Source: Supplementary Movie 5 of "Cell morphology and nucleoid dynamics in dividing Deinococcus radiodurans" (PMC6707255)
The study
The authors use spinning-disk and super-resolution microscopy to examine the shape of the cells and of the nucleoid (the compacted genomic DNA) in Deinococcus radiodurans, a spherical bacterium about 2 µm across that grows as pairs (diads) and groups of four (tetrads).

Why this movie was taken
Other movies in the paper follow nucleoids every 5 or 10 min over 3 h; this one samples them at much shorter intervals. Live, exponentially growing cells on a nutrient agarose pad at 30 °C carry the abundant DNA-associated protein HU fused to mCherry (red), which marks the nucleoid. No membrane or cell wall stain is shown, so cell outlines are not visible. Single panel, spinning-disk confocal 3D time-lapse; how the z-planes were combined for display is not stated. Images were taken every 20 s for 10 min; no clock is printed. The authors corrected HU-mCherry time-lapses for bleaching, so overall brightness should be read with caution. Scale bar 4.2 µm.

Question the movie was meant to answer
What do the shape, position and orientation of individual nucleoids do, if anything, over seconds to minutes?

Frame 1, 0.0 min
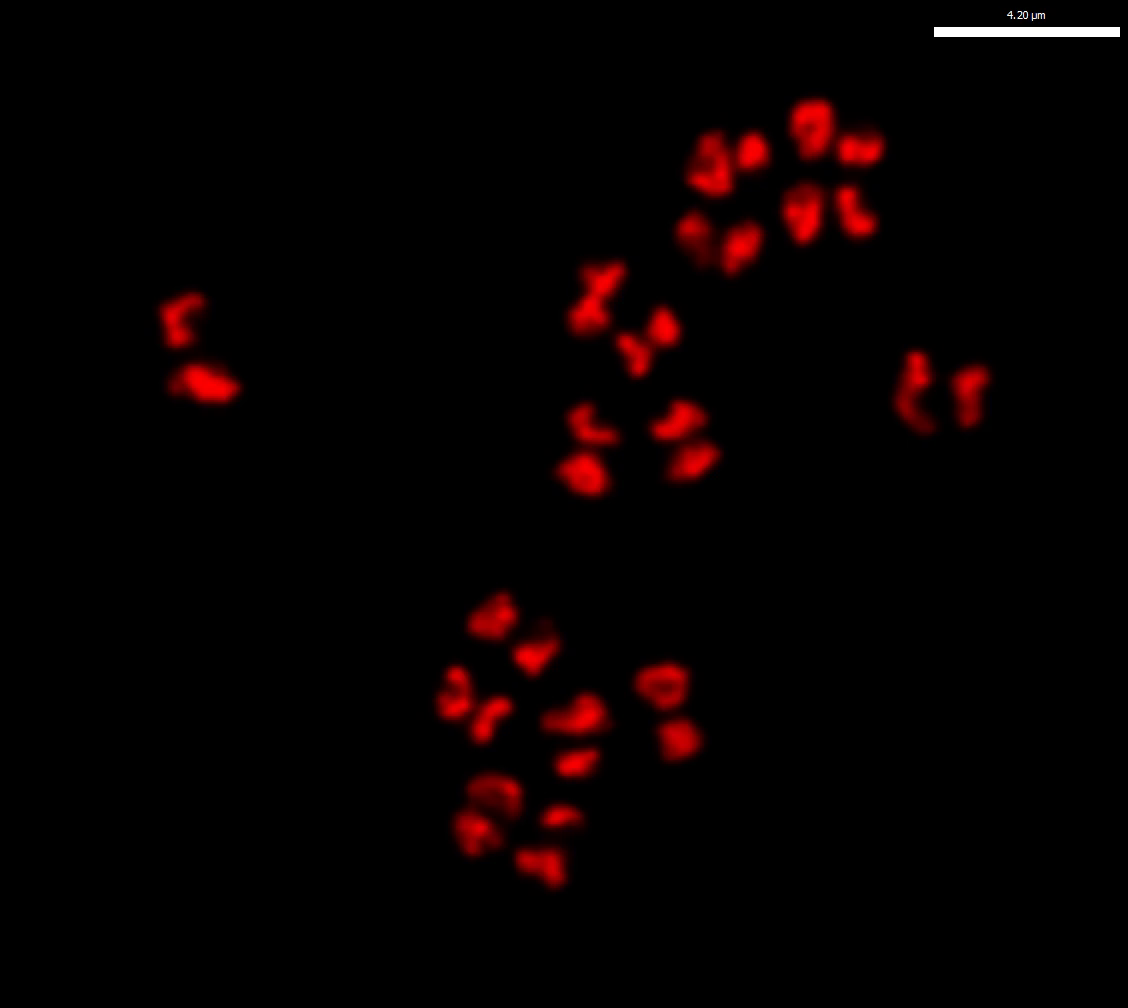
Each glowing body is the nucleoid of a *Deinococcus radiodurans* cell: several genome copies, packed by DNA-binding proteins and supercoiling into a mass occupying only part of a roughly 2 µm cell. HU is among the most abundant of these proteins in this species, so HU-mCherry reports where the DNA lies. Without a nuclear envelope, the mass must stay compact yet remain open to replication, transcription and segregation. Successive divisions in alternating perpendicular planes keep sisters together as diads and tetrads.

The unstained walls can only be inferred, but the nucleoids sit in pairs and fours separated by dark gaps, as expected for sister cells held together. Most are about 1 µm across and their forms vary: near-rings with a dim centre, crescents, bent rods, branched masses and compact lumps. Growth is unsynchronised, so some of this variety probably reflects cell-cycle stage, and some the angle of view. Two lobes in the central group meet at a narrow waist, perhaps a segregating nucleoid, or simply two neighbours touching in projection.

A single frame cannot say whether these shapes are stable architectures or snapshots of moving DNA. The cells are sampled about every half-minute by the time labels; the stated 20 s interval would make every elapsed time given here about 40% shorter. Either way the record is too short for much growth, so it tests whether each nucleoid bends, turns or rearranges within its cell.

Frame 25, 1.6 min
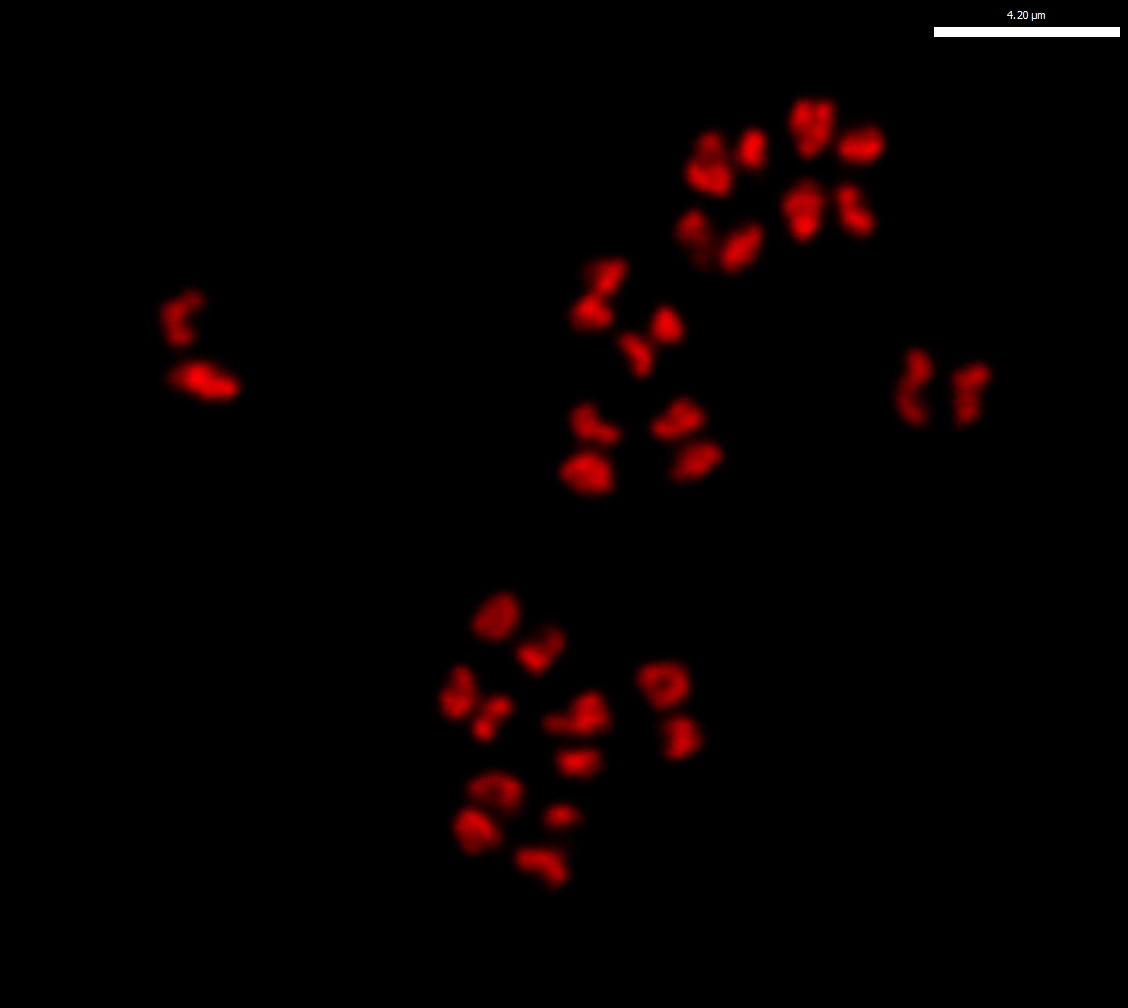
The nucleoids are reshaping in place within a minute or two, so the forms in the first frame were momentary conformations of mobile DNA. Each mass keeps its place among its sisters while its arms shift. In the upper tetrads, one near-ring has opened into two parallel lobes joined at one end. In the lower group, a nucleoid with a faint side arm has become a clear V, its arm filling in by about 1 min and persisting. A Y-shaped nucleoid in the central group is now closer to a bent rod.

This is far too fast for growth or replication to explain. Probably the DNA, loosely held by HU and supercoiling, is shaken by thermal motion and by transcription and other ATP-driven activity. Tilting in depth could mimic some changes, and HU exchanging on DNA could shift signal without moving it. The waisted pair has not separated, so segregation remains undecided. The slight general dimming probably reflects imaging rather than HU loss.

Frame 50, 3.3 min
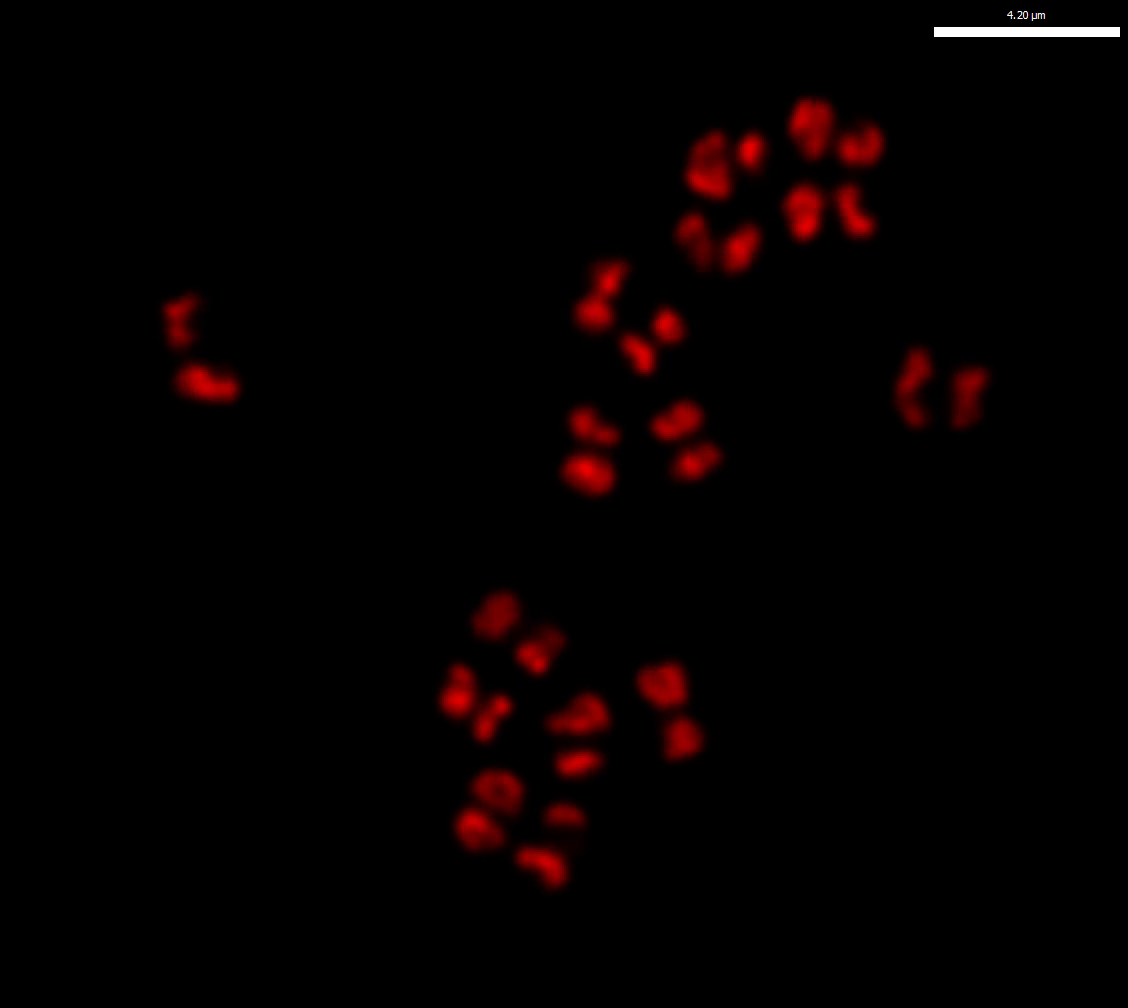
The nucleoids keep rearranging, but the changes run in different directions from cell to cell, and some reverse. In the lower group, one near-ring holds its dim centre for about a minute and then fills in, while an arch in a neighbouring tetrad curls almost into a ring. A compact nucleoid in the upper right tetrad splits into two lobes, then shows a U. Rings, arches and lumps are therefore probably interchangeable folds of one flexible mass.

Sampled depth complicates this at 3.3 min: the lowest tetrad's arch gains HU signal relative to the rest of the field while the left-hand diad's upper nucleoid loses it. Cells at different heights would behave this way if the imaged depth shifted, so part of the arch's closure may be DNA entering the sampled depth.

The overall layout is steadier: the long, sinuous nucleoid in the right-hand diad and the L-shaped one in the upper right tetrad keep their axes. Confinement and cell-cycle stage probably set this coarse form, while local DNA segments fluctuate faster.

The V's side arm, described earlier as persisting, fades, partly returns and weakens again. The waisted pair's junction thickens, then narrows, without separating, so one pinched look does not establish segregation.

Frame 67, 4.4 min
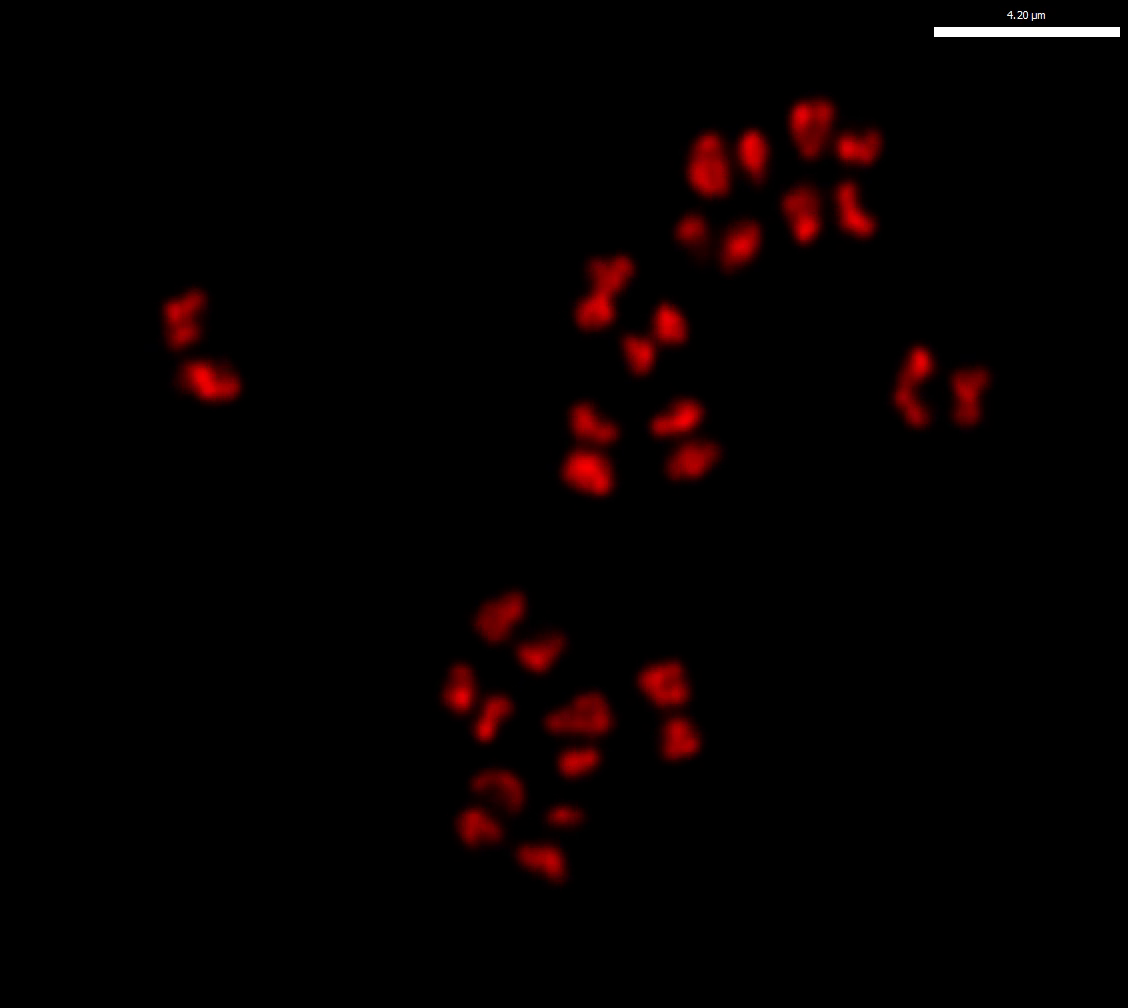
The DNA keeps shifting within nucleoids whose centres stay put among their sisters, but the largest change here is shared across the field and is probably a shift in the depth being imaged. Between 3.9 and 4.4 min the lowest tetrad's arch loses about a third of its relative HU signal and its neighbouring short bar fades, while the left-hand diad's upper nucleoid and the right-hand diad's crescent brighten. In the upper tetrad one sister's arch loses an arm just as another sister lengthens. Cells at different heights would change in opposite directions like this if the sampled depth moved; independent folding would not be so coordinated.

The lowest tetrad's near-ring thins on one side by 3.9 min and is an open arch by 4.4 min. Ring opening may be real, but the depth shift contributes. The shrinking arch and bar therefore need not be genome loss or compaction.

The long nucleoid of the right-hand diad keeps its axis, and its bright end recovers after looking dim at 3.3 min, while its sister narrows at the middle. In the waisted pair, the upper lobe opens into a V, yet the junction holds, so segregation is still unproven.

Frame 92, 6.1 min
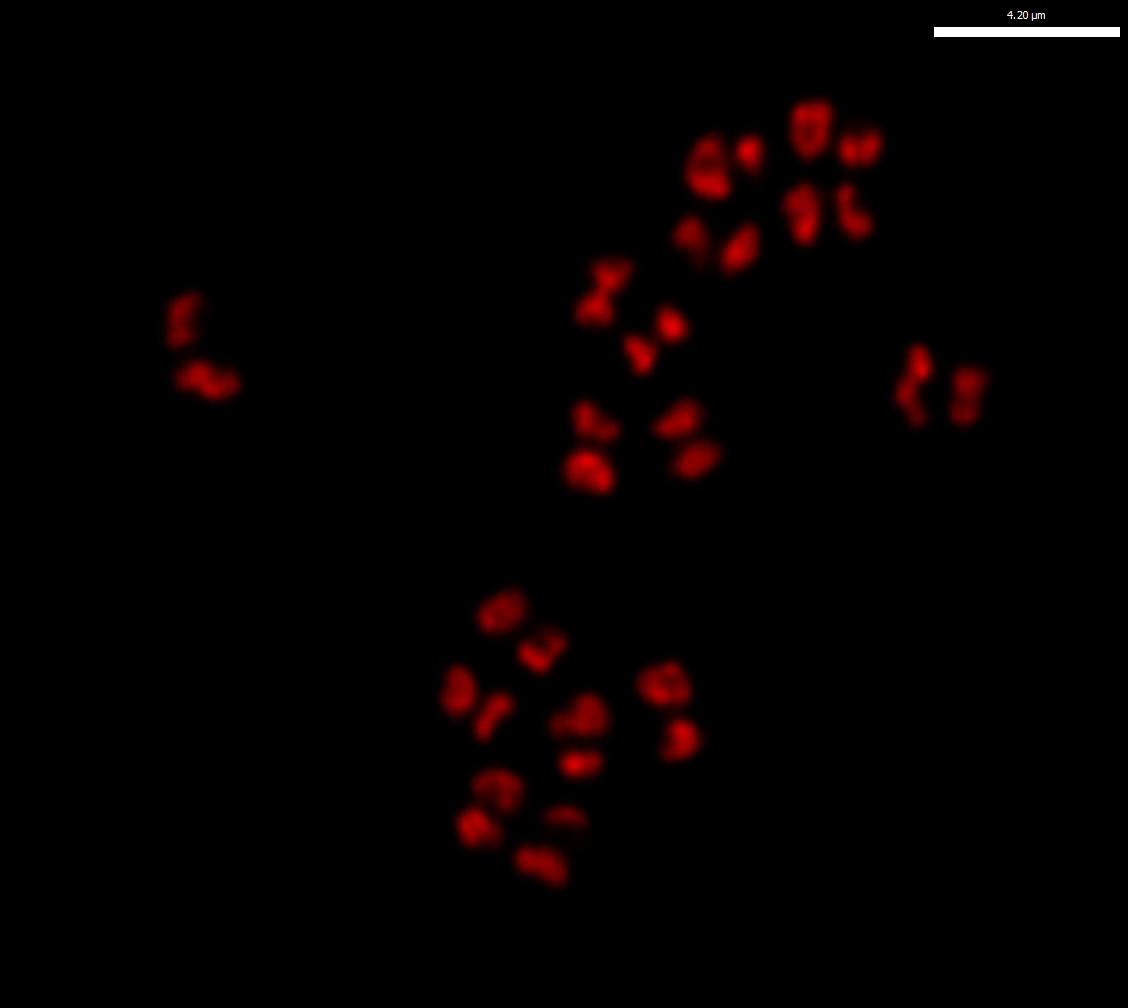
The nucleoids keep refolding, but the apparent recovery of two that had seemed to lose DNA is shared with their neighbours and is mostly explained by imaged depth. In the lowest tetrad, the short bar dims further and its neighbouring arch stays thin until 5.6 min; by 6.1 min both regain about 40% in relative HU signal, the bar becoming a shallow arch and the arch gaining an inward branch. In the same step the left-hand diad's upper nucleoid loses about a fifth, and an elongated nucleoid in the upper tetrad turns compact. Opposite changes in cells at different heights point to DNA moving in and out of the sampled depth, not genome loss or coordinated folding.

Some reshaping stands apart from this. The waist in the right-hand diad's paler nucleoid fills by 5.6 min, at nearly the same depth as the 4.4 min view, leaving a straighter rod. That narrowing was therefore not a committed step in segregation. In the upper right tetrad a notched nucleoid becomes a near-ring.

The waisted pair in the central group still stays joined as its junction thickens and thins. The L-shaped and sinuous nucleoids keep their axes within about 10°, so flexible DNA probably fluctuates within a slower overall architecture set by cell geometry and cycle stage.

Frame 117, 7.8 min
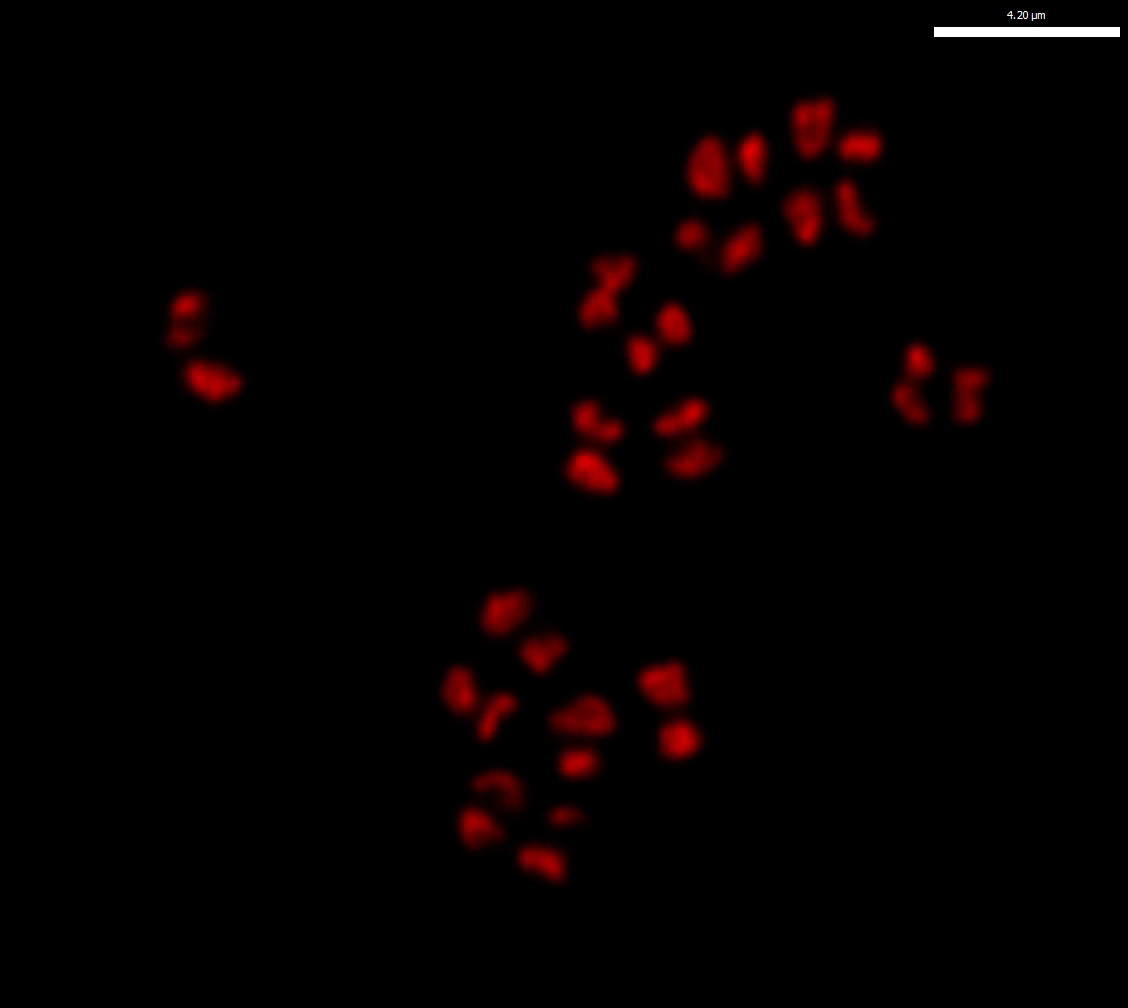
The nucleoids are still refolding in place, and the link within the sinuous one in the right-hand diad has weakened: by 7.2 min its upper lobe is almost detached from the lower crescent, and the gap remains at 7.8 min. Its long axis is unchanged, so this is the movie's best candidate for two segregating DNA masses. Yet the junction keeps about 40% of the fainter lobe's peak HU signal, against 5% or less between the two sister cells, and it dipped to about half at 1.1 and 5.5 min before recovering. Optical blur fills part of any narrow gap, but a DNA bridge is likely. Its sister has narrowed at the middle again after filling in, so such gaps may close.

In the left-hand diad, one nucleoid resolves into two lobes while the other shortens from a bent rod into a compact lump. In the upper right tetrad, the two-lobed nucleoid beside the near-ring passes through a U to a bar. In the lowest tetrad, the arch loses its new branch and the neighbouring bar shrinks again, but other cells brighten at the same time, so this is largely another change in sampled depth. The central waisted pair stays joined.

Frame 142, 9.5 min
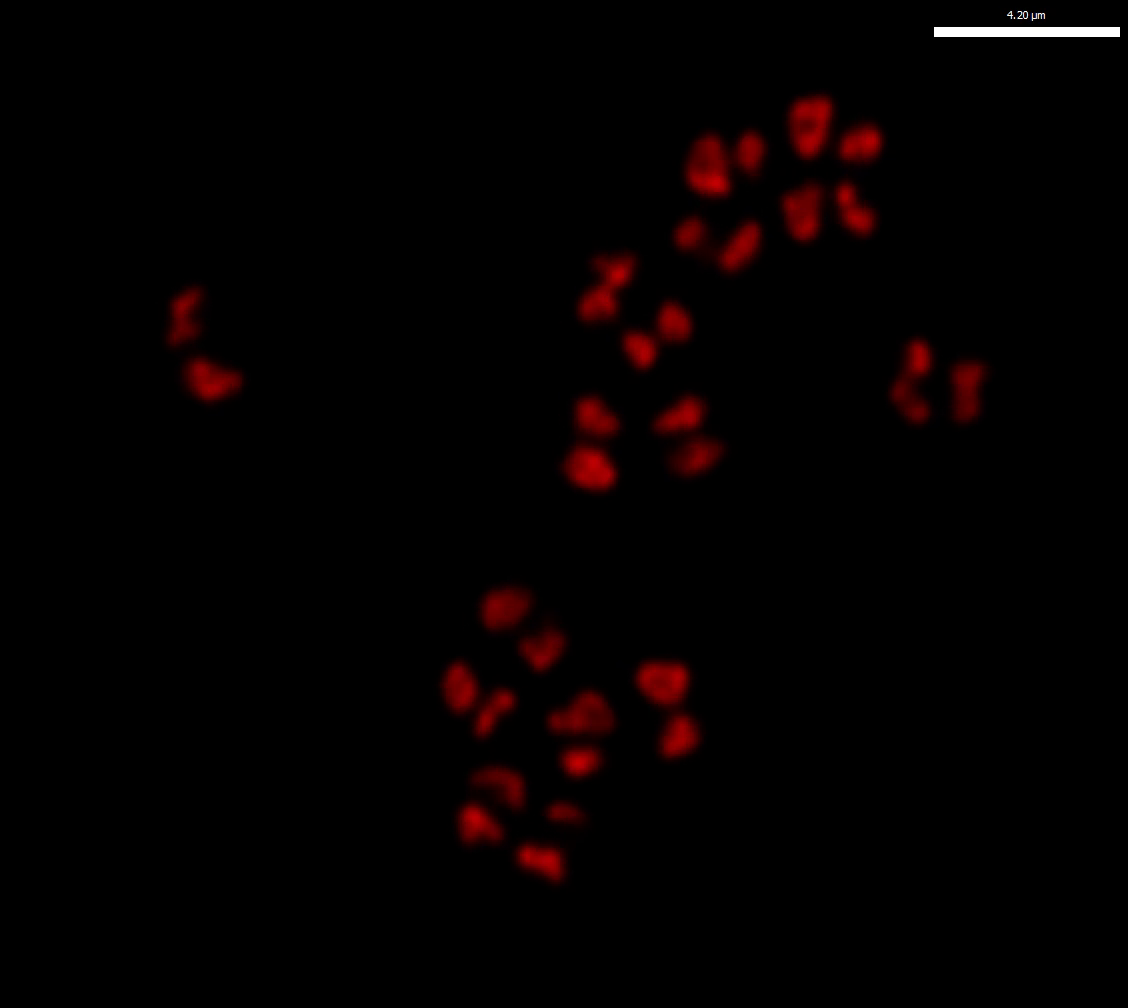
The nucleoids keep refolding in place, and the movie's best segregation candidate weakens: in the right-hand diad, the detached-looking upper lobe regains contact with the crescent by 8.9 min and stays faintly joined at 9.5 min. Its sister's waist also fills again. In the left-hand diad, the two-lobed nucleoid becomes a continuous crescent, separates into lobes, then rejoins. Such gaps are therefore more likely momentary thinning of DNA, tilting or low HU signal than completed segregation.

The clearest local rearrangement is in the upper right tetrad, where the L-shaped nucleoid pinches into two lobes along an unchanged axis by 8.9–9.5 min. Its total HU signal does not follow the field-wide changes in sampled depth, so DNA or HU has probably redistributed along it. Nearby, a U closes across its top.

Other changes are harder to assign. In the upper tetrad, the large, nearly filled nucleoid opens a dim centre, but it has looked filled or hollow mainly as the sampled depth changed. The lowest tetrad's arch and short bar brighten and broaden at 8.9 min and partly fade by 9.5 min, again in step with depth.

Across nearly 10 labelled minutes, the DNA behaves as a flexible mass fluctuating within a steadier position and coarse orientation. Net segregation, probably slower, would need longer tracking to establish.

